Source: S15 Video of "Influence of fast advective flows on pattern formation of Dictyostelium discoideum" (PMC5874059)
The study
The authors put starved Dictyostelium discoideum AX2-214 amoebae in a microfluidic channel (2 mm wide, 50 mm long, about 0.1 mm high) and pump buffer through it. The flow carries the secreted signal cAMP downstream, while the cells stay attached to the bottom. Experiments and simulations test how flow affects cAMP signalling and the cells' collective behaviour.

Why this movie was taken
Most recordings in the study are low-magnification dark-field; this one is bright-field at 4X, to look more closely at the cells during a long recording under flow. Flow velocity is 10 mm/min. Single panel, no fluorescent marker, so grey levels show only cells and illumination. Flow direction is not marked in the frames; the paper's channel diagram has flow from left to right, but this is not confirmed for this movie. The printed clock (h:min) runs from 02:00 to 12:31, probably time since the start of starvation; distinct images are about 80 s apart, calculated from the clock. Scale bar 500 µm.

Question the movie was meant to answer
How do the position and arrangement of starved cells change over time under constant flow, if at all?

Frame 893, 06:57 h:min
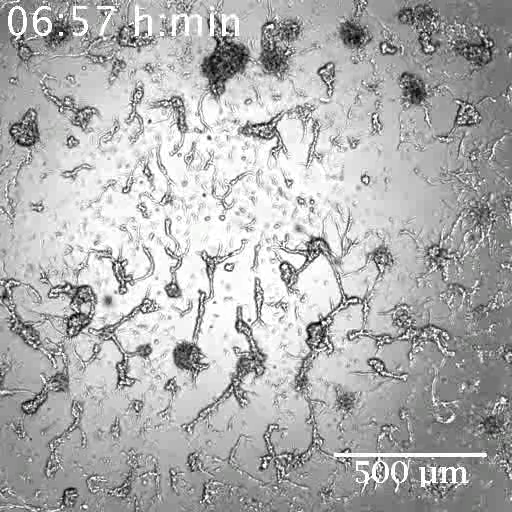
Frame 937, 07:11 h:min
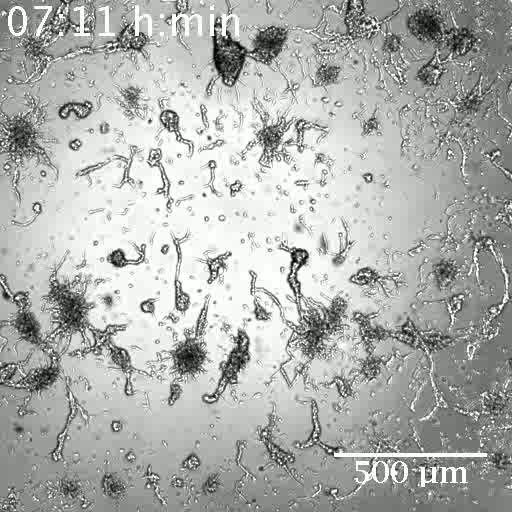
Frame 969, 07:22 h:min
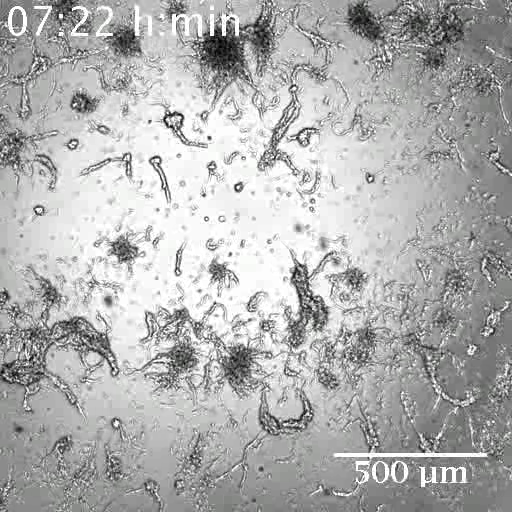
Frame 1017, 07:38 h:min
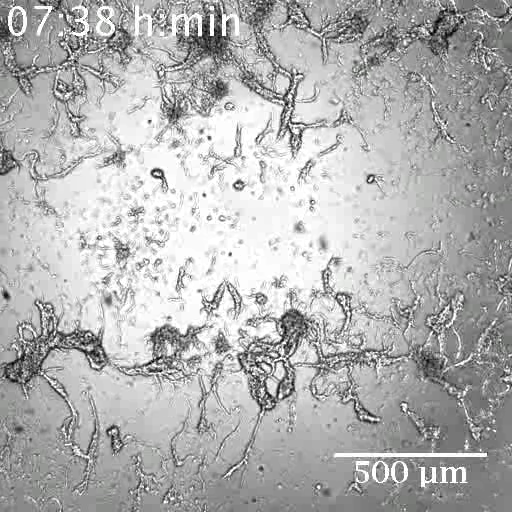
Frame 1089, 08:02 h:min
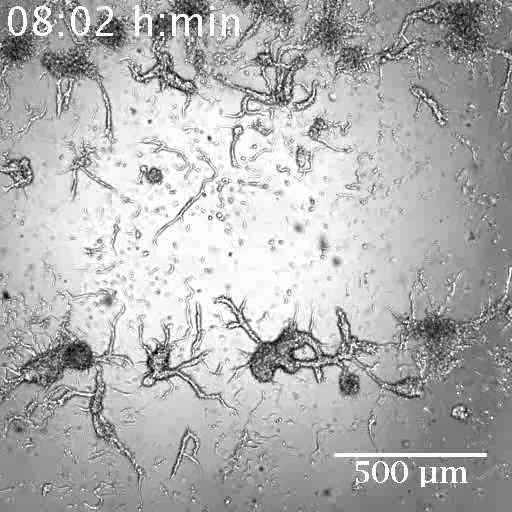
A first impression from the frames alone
Tadpole-like chains seem to point away from the central band: heads toward the upper row above it, toward the lower row below it. Seen: at 07:06-07:11 several chains in the lower centre have a round, thick head at their lower end and a thin tail reaching up toward the middle. At 07:22-07:38 and 08:18 several chains in the upper centre carry a ring-like head at the upper end with the tail hanging toward the middle. The middle then becomes sparse and the later mounds lie above and below it. Inference: cells may be sorted across the presumed flow axis between two competing lengthwise signal territories, with a divide between them. Flow alone should not choose a direction at right angles to itself. Avoidance of the bright central illumination is a serious alternative. The pattern comes from a few chains in still frames, and there are exceptions.

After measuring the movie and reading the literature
Cells part crosswise, leaving a cleared lane
In one recording under flow, starving Dictyostelium cells briefly crept apart in two opposite directions across the channel, leaving a sparse lane between two rows of clumps, but the tadpole shape of the cell chains did not reliably show which way they moved and the cause was not tested.

Limits first. This is one field in one movie. cAMP is not visible, the light was not moved, single cells were not tracked, and no no-flow recording at this stage was found. My one test of wave guidance, in S14, was null.

The first reader inferred a divide from the shape of a few chains. There is a divide in the motion for about half an hour; the chains are poor evidence for it.

Chains. With one vote per track, heads above the divide point up in 33 of 48 (31 of 52 to 38 of 60 under other cut-offs, p 0.013 to 0.21). Between divide and lower row, 12 of 28 point down, which is chance under every cut-off. Thick ends show no net advance along their axis (n=94), and one upper tadpole shortens in place. Tadpoles are probably chains collapsing into clumps (inference).

Motion. Patch displacement, checked on a synthetic divergence, shows material above y 188 moving up and below it moving down at 06:20-06:48, in 62 of 63 frame-by-third tests, against 2 of 23 frames at 04:30-05:00, when cells hardly move. Against a simple standing divide: at 05:30-06:00 the upper and middle field moved slightly up together; after 06:50 the upper side nearly stops and only the lower side keeps clearing; the edge of that zone shifts about 100 px by 08:24, unevenly across the field. Cells re-enter the upper lane after 08:18 and some stay (supplied frames).

Cause, untested. Flow-stretched aggregation territories fit best: the paper reports lateral streams and crosswise waves, and shear is far below the sensing threshold. The closest rival is channel geometry: in S14 all 13 sections have a lane in the central third, though there are about three rows per section and 10 of 25 interior lanes are off-centre. Light avoidance has some support, since cells above and in the middle move down the light gradient. But cells below the lower row move up it, sideways motion is within 0.06 px per 80 s at 06:20-06:48, and the dimmer right third also parts, somewhat more slowly. 'Competition' between rows has no direct evidence.

Source. Figs 15 and 16 already display rows, lanes and tadpoles. What remains new is a measured, brief crosswise parting in a single field. Flow direction is unmarked in this movie; late clump tails pointing right agree with left-to-right flow (supplied frames, inference). The two scale bars for this field disagree, 500 against 200 µm, so distances and speeds are uncertain about twofold.

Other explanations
1. Channel geometry: waves starting at the side walls draw cells outward and leave a middle lane. FOR: in S14 13 of 13 sections have a lane in the central third (y 24-44 of 68 px; 15 of 25 interior lanes); the paper says fast-flow waves start at the top or bottom of the inlet. AGAINST: S14 has about 2.9 rows per section, not one at each wall, with 10 of 25 interior lanes off-centre; in S15 cells below the lower row move away from the lower edge. Walls are not visible in S15. It can coexist with territories. Probability 0.2.
2. Avoidance of the bright spot. FOR: spot centre y 232, x 215 lies near the lane; motion along the light gradient is negative above y 185 (-0.30, -0.04, -0.03) and in the middle (-0.08 to -0.10). AGAINST: below y 370 it is positive (+0.17, +0.26, +0.09); mean vx is within 0.06 across all x bands at 06:20-06:48; the about 25% dimmer right third also parts, 20/21, though its downward speed is lower (+0.30 against +0.40); S14 forms lanes under its own lighting. PMC12088058 found single cells not phototactic but cites conflicting studies. Not excluded as a contributor. Probability 0.07.
3. Local collapse of streams into the nearest clump without a territory boundary. FOR: heads do not lead; one tadpole shortens in place. AGAINST: opposite motion across all three thirds. Probability 0.1; likely explains tadpole shapes.
4. Drift or focus: opposite signs in one frame argue against it. Probability 0.01.
5. Direct shear guidance: far below threshold. Probability 0.02.

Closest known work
Nearest, opened: PMC5874059, the source. Same: this movie, rows, lanes, lateral streams toward centres. Left as new: only the measured crosswise parting and its timing, in one field. PMC12088058 (opened, passages): single cells not phototactic; no flow, no rows. PMC6408547 and PMC10865387 (search listing only): spontaneous cAMP centres, and territories formed by cAMP waves. Ref. 35 of the source, cited for similar cone-shaped streams in water flow, was not found; it may already describe this.

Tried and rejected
First segmentation joined everything; rejected on overlays, replaced. Thick end as compass: not supported. Light avoidance as the main cause: not supported. Reading pulses in the motion as cAMP waves: the 4.01-min peak in the upper band equals the movie's flicker. Predicting S14 rows from wave lead or wave-direction divergence: null in four windows, no positive control. S15 wave phase: small or incoherent, not relied on. 'Lanes at varied positions in S14' as evidence against a geometric cause: narrowed, because every section also has a lane in the central third.

